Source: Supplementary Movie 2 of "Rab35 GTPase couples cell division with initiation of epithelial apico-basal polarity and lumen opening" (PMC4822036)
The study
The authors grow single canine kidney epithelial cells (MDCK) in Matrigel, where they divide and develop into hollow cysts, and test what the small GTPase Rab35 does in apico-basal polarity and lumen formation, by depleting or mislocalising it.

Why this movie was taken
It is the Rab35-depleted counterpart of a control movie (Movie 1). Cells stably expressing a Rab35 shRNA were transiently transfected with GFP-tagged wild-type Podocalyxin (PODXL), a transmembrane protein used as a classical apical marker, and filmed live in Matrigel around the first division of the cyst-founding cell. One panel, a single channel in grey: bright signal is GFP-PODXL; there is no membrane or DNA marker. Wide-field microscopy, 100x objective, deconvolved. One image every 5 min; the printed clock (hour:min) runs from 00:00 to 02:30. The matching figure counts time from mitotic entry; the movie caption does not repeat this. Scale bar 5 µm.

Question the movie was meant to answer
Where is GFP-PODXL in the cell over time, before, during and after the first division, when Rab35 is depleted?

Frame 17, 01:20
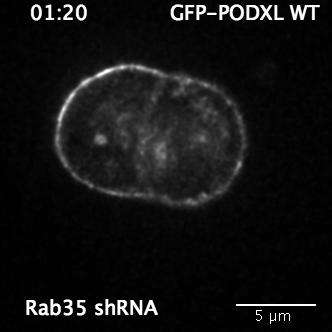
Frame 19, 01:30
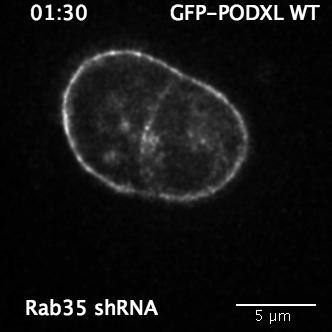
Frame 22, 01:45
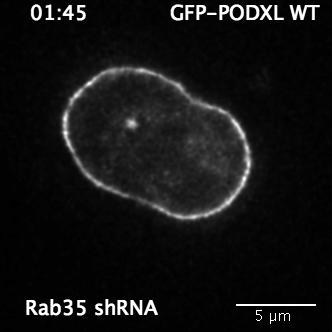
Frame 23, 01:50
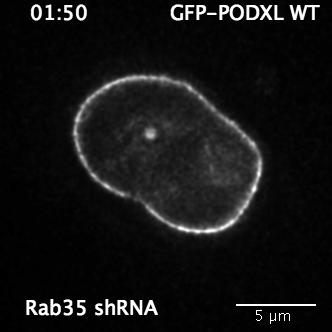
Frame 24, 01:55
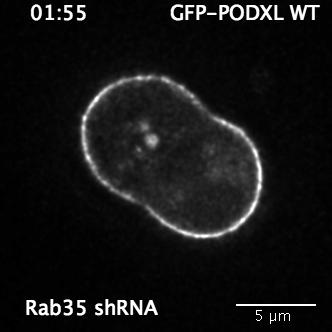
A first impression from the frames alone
A touch-and-leave sequence: PODXL reaches the contact when control delivery begins, then is lost as the sister's periphery brightens. Frames show an intense body about 1 µm from the contact with a smaller spot at or beside it (01:25), then a loose cluster touching a beaded contact line (01:30). By 01:35 both are almost gone and the sister's outer membrane is much brighter, and it stays bright. According to the notes, the control movie first shows lasting contact PODXL at this time. Inference: carriers arrive without normal Rab35 levels but are not held, so the failure would lie in capture or retention, not approach. Alternative: a focal or tilt change near 01:35 both sharpens the outline and hides the contact and cluster. The outer gain is larger than the visible internal loss, so this cargo cannot be the only source.

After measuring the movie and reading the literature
Apical protein nears new contact, then surfaces elsewhere
In the one filmed kidney cell pair lacking Rab35, the apical protein podocalyxin gathers beside the new cell-cell contact, is gone from view within five minutes, and the outer surface brightens; the paper already says most of this, and the movie cannot show that carriers attached and let go.

The proposed mechanism - carriers reach the contact, are not held, and go to the periphery - cannot be tested here: it needs a surface-sensitive tag, a membrane marker and fast volumes. What follows rests on one Rab35-depleted pair.

When a kidney epithelial cell divides in matrix, podocalyxin should leave the outer surface, collect inside each daughter and be delivered to the new contact, where the lumen opens. In this pair it ends outside. The first reader's picture is real in one of the two daughters: at 01:25 an intense body lies just right of the contact with a small spot on it; at 01:30 a loose cluster lies on a beaded line; by 01:35 both are nearly gone. A path traced along the contact exceeds parallel paths inside the cells at 01:10-01:30, most strongly at 01:25-01:30, and in none of the 12 later frames by more than 1.3 grey levels. The right outline doubles in integrated intensity.

The causal story is weak. About 40% of the right outline's gain comes before the cluster dims, and the gain is three times the loss. Contact signal lasted 25 minutes, so this was no brief first visit. The left daughter brightened outside by 01:20 without a visible touch. The right outline also sharpens at 01:35, so refocusing contributes, though it does not readily explain 12 frames without a contact line as the pair turns.

In the control pair a contact spot is retained and grows. In the pair with podocalyxin that cannot bind Rab35, one daughter holds signal at the contact edge for about half an hour, but its rim brightens during that time; its sister's rim brightens while its pool stays away from the contact. Two of four daughters thus invert with no touch seen.

The source paper states that the compartments approach, dim, and podocalyxin returns to the matrix-facing membrane, and proposes failed capture by Rab35. It prints the 01:25 and 01:40 frames, shows unchanged internalisation, and reports normal delivery at 1 to 10 h, so a clock match with the control means little. The later papers I read in part name other tethers and inversions but no contact dwell in those passages.

Verdict: sequence confirmed in one daughter; capture failure is the authors' own model; docking followed by release is untested. The only unreported detail is the contact cluster, too thin to stand as a finding.

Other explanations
1. Focus or roll at 01:25-01:40: about 50% as a contributor, 15% as the whole cause. FOR: right-rim half-width 4 to 3 px; axis turns 10 to 25 deg over 01:20-01:30; dark interior areas move; mid-zone frame correlation falls (0.77, 0.49, 0.55), though it would also fall if the bright structure were lost. AGAINST: 12 frames with no contact line above null; constant area; integrated rim gain.
2. The outer gain comes mostly from other stores (diffuse vesicles, out-of-plane pools, new GFP-PODXL): about 60% as a large share. FOR: 3x budget gap; rim rises first; whole-pair in-plane signal climbs 850k to 1.33M by 02:30; left daughter earlier. AGAINST: one plane cannot exclude a large out-of-plane contact pool.
3. Dispersal near the contact without docking: about 35%. FOR: pool near the contact since 00:55; 2 of 4 daughters show no touch. AGAINST: spots lie on the line at 01:25-01:30 within resolution.
4. Fusion at the contact followed by spread or re-endocytosis: about 15%. FOR: beaded line over 25 min. AGAINST: no direct evidence; needs a surface reporter.
5. Display change or saturation: unlikely. Rim clipping is 0 in frames 18-21; background 7-8; no repeated frames.

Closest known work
Nearest: PMC4822036 (source, opened): same movie, same approach, dimming, outer gain and capture model. Left as new: only the contact cluster seen in 1 of 2 daughters, not its meaning.
PMC7360740 (IRSp53, passages read): Rab35 and IRSp53 precede PODXL at the contact; Rab35 silencing gives inversion and multiple foci; those depleted data are fixed cysts, no dwell described in the passages read.
PMC4976216 (Cingulin, passages read): another AMIS tether, for Rab11/FIP5 endosomes; Rac1 inhibition leaves vesicle clusters or inverted cysts.
PMC11609601 (IQGAP1, passages read): early doublets are normally inverted and reorient; Cdc42 loss blocks delivery after endocytosis and leaves apical vesicles; Rab35 not in the passages read.
PMC9458672 (Rab35 in endothelium, passages read): podocalyxin mislocalised without Rab35; actin role favoured.

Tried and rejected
Threshold-mask rim means were replaced by outline-normal profiles because of edge bias. The fixed-line contact ridge was replaced by a path search with parallel-path nulls, which changed the result: contact signal is above null for 25 min, not for one visit. Interior correlation as a focus test was inconclusive. The blob tracker on the mutant movie merged pool and rim; a red-channel contact trace replaced it. Tilt as sole cause and clipping were rejected. A check ended in a script error; only its picture is used. A podocalyxin multi-Rab screen I recall was not returned by the search, so it is untested.

